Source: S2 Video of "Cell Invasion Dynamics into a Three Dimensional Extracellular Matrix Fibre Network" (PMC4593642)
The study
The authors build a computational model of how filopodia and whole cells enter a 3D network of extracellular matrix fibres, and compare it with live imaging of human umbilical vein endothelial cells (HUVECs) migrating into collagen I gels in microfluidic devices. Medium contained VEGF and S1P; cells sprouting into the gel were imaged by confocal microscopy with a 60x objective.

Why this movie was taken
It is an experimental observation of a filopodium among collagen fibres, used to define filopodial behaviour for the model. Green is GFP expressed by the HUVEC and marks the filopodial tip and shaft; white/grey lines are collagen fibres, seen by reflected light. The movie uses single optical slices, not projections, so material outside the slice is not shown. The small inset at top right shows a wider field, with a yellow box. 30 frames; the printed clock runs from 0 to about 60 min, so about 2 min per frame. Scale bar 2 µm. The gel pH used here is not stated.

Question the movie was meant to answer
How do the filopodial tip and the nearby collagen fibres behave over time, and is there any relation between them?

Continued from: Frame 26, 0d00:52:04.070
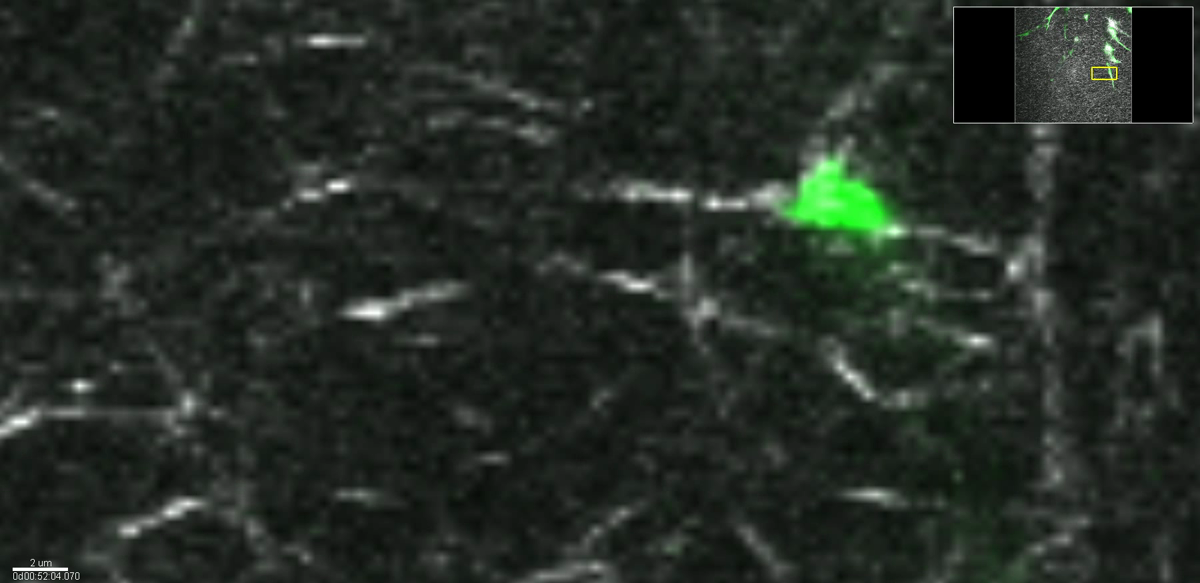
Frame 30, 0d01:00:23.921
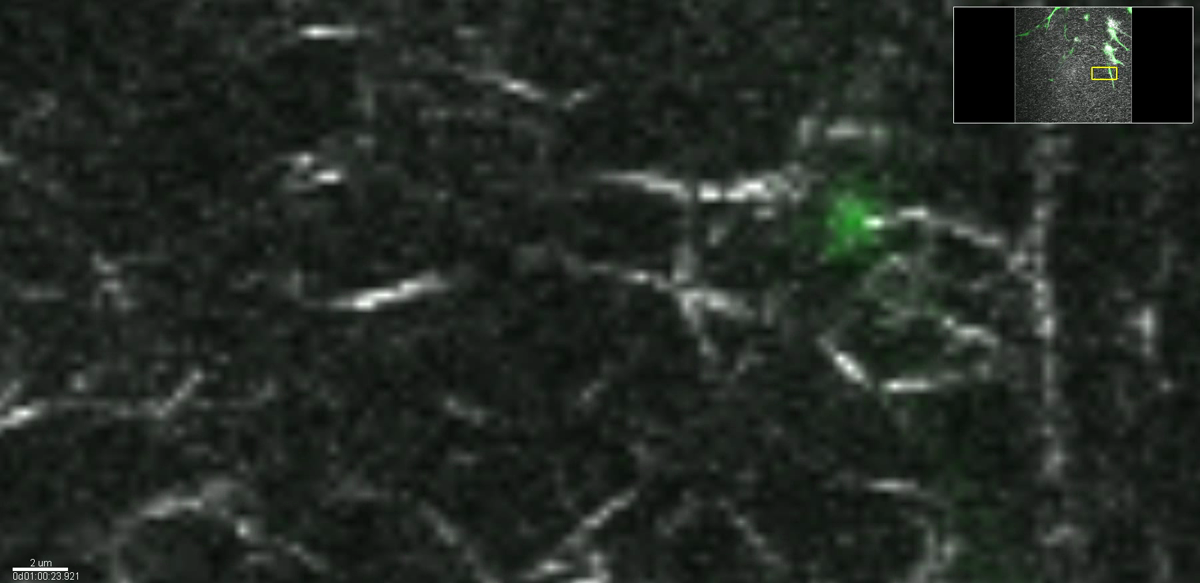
The endothelial main process is withdrawing its bulge from this slice, with one brief partial recovery. Within two minutes the wedge shrank from about 4 µm to a 2 µm spot, losing contact with the fibre on the side facing the old branch's territory. A dim, ragged lobe then spread back toward that fibre but did not hold, the bright part compacted to about 2 µm, and by the end only diffuse GFP remains. The distant collagen stays comparatively similar through these steps, so the local changes probably include real movement of the cell surface; a smaller change in depth near 58 min may add to them. Local loss of actin support is a plausible cause.

The cell is not retracting altogether. A depth projection of the same cell (S11 movie) at 54–58 min shows the main process still running through, somewhat slimmer than early on, with only a low tuft at the old branch site. It also shows a fine new filopodium about 1–2 µm long on the opposite side of the process, missed by this slice.

The fibre left by the wedge stayed within about 0.5 µm of its place, with no clear recoil, so it probably bore little tension. The opposite fibre still meets the GFP, its end now visible inside the former wedge and bowed by about 0.5 µm, perhaps a surviving contact. Across the hour, fibres look more like temporary footholds than cargo being reeled in; weak pulling cannot be excluded.

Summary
The GFP-filled endothelial cell extends one side branch into collagen, then takes it back into the main process. Probably, actin assembly extends thin probes, cytoplasm fills them, integrins grip fibres, and the branch drains back when support fails.

At 0 min a forked branch tip was already among fibres. In the slice it shot out about 4 µm in two minutes, slipped back 1 µm, fanned out by 6 min and resolved into one wedge by 12.5 min. A depth projection of the same cell at the same times (the study's S11 movie) shows that the tip continued outward beyond this slice, about 7.5 µm in all, and held there until 17 min. The branch then thinned to a thread by 21 min, was a short stub by 25 min and was nearly gone by 29 min, retracting at about 1.2 µm/min.

The GFP lobes seen later, at 25–44 and 48–60 min, lie inside the outline of the main process. They are sections of its surface at the old branch base, changed partly by depth and partly by real bulging, not new side branches. The projection shows one true stub there, at 37 min, up to 2 µm long and mostly outside the slice, and a fine filopodium on the opposite side near 58 min.

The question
The movie answers this partly. The tip was dynamic, extending, forking, thickening and retreating within minutes, while fibres beside it moved about 0.3 µm or less. The relation seen is contact and alignment: the branch lay along fibres and turned toward the oblique fibre by 12.5 min.

Pulling is not established. The apparent straightening of the oblique fibre came with a changing slice, and there was no clear recoil when the branch was lost by 25 min. A match in depth at 40 min shows that the branch truly retracted. Weak or out-of-plane pulling remains possible; the study's bead movies (S13 and S14) are described as showing gel moving toward extending tips and relaxing as they retract.

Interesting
1. The branch thinned about fourfold at mid-length, from 2.6 to 0.6 µm, while its tip came back 4.5 µm (17–21 min), still tethered to a broad cone. Drainage of cytoplasm around a surviving core may precede release. Moderate to high confidence for the thinning, low for the cause. Image a membrane marker with Lifeact in full stacks, with and without myosin II inhibition. In other cells, myosin IIA is needed for filopodial tips to stay attached under load (PMC6689027).

2. The old branch base stayed active, bulging at about 27 and 50 min and raising a stub at 37 min. A persistent actin-nucleating or adhesion site could seed this. Low to moderate confidence. Follow Lifeact and paxillin there in three dimensions.

3. Fibres in the branch's former territory shifted together by about 0.4 µm between 29 and 33 min, toward the main process and its leading end, while distant fibres moved about 0.1 µm. The main process may have pulled, or the gel relaxed late. Moderate confidence in the shift, low in the cause. Track embedded beads in three dimensions, then sever a branch by laser or inhibit myosin II and measure recoil.

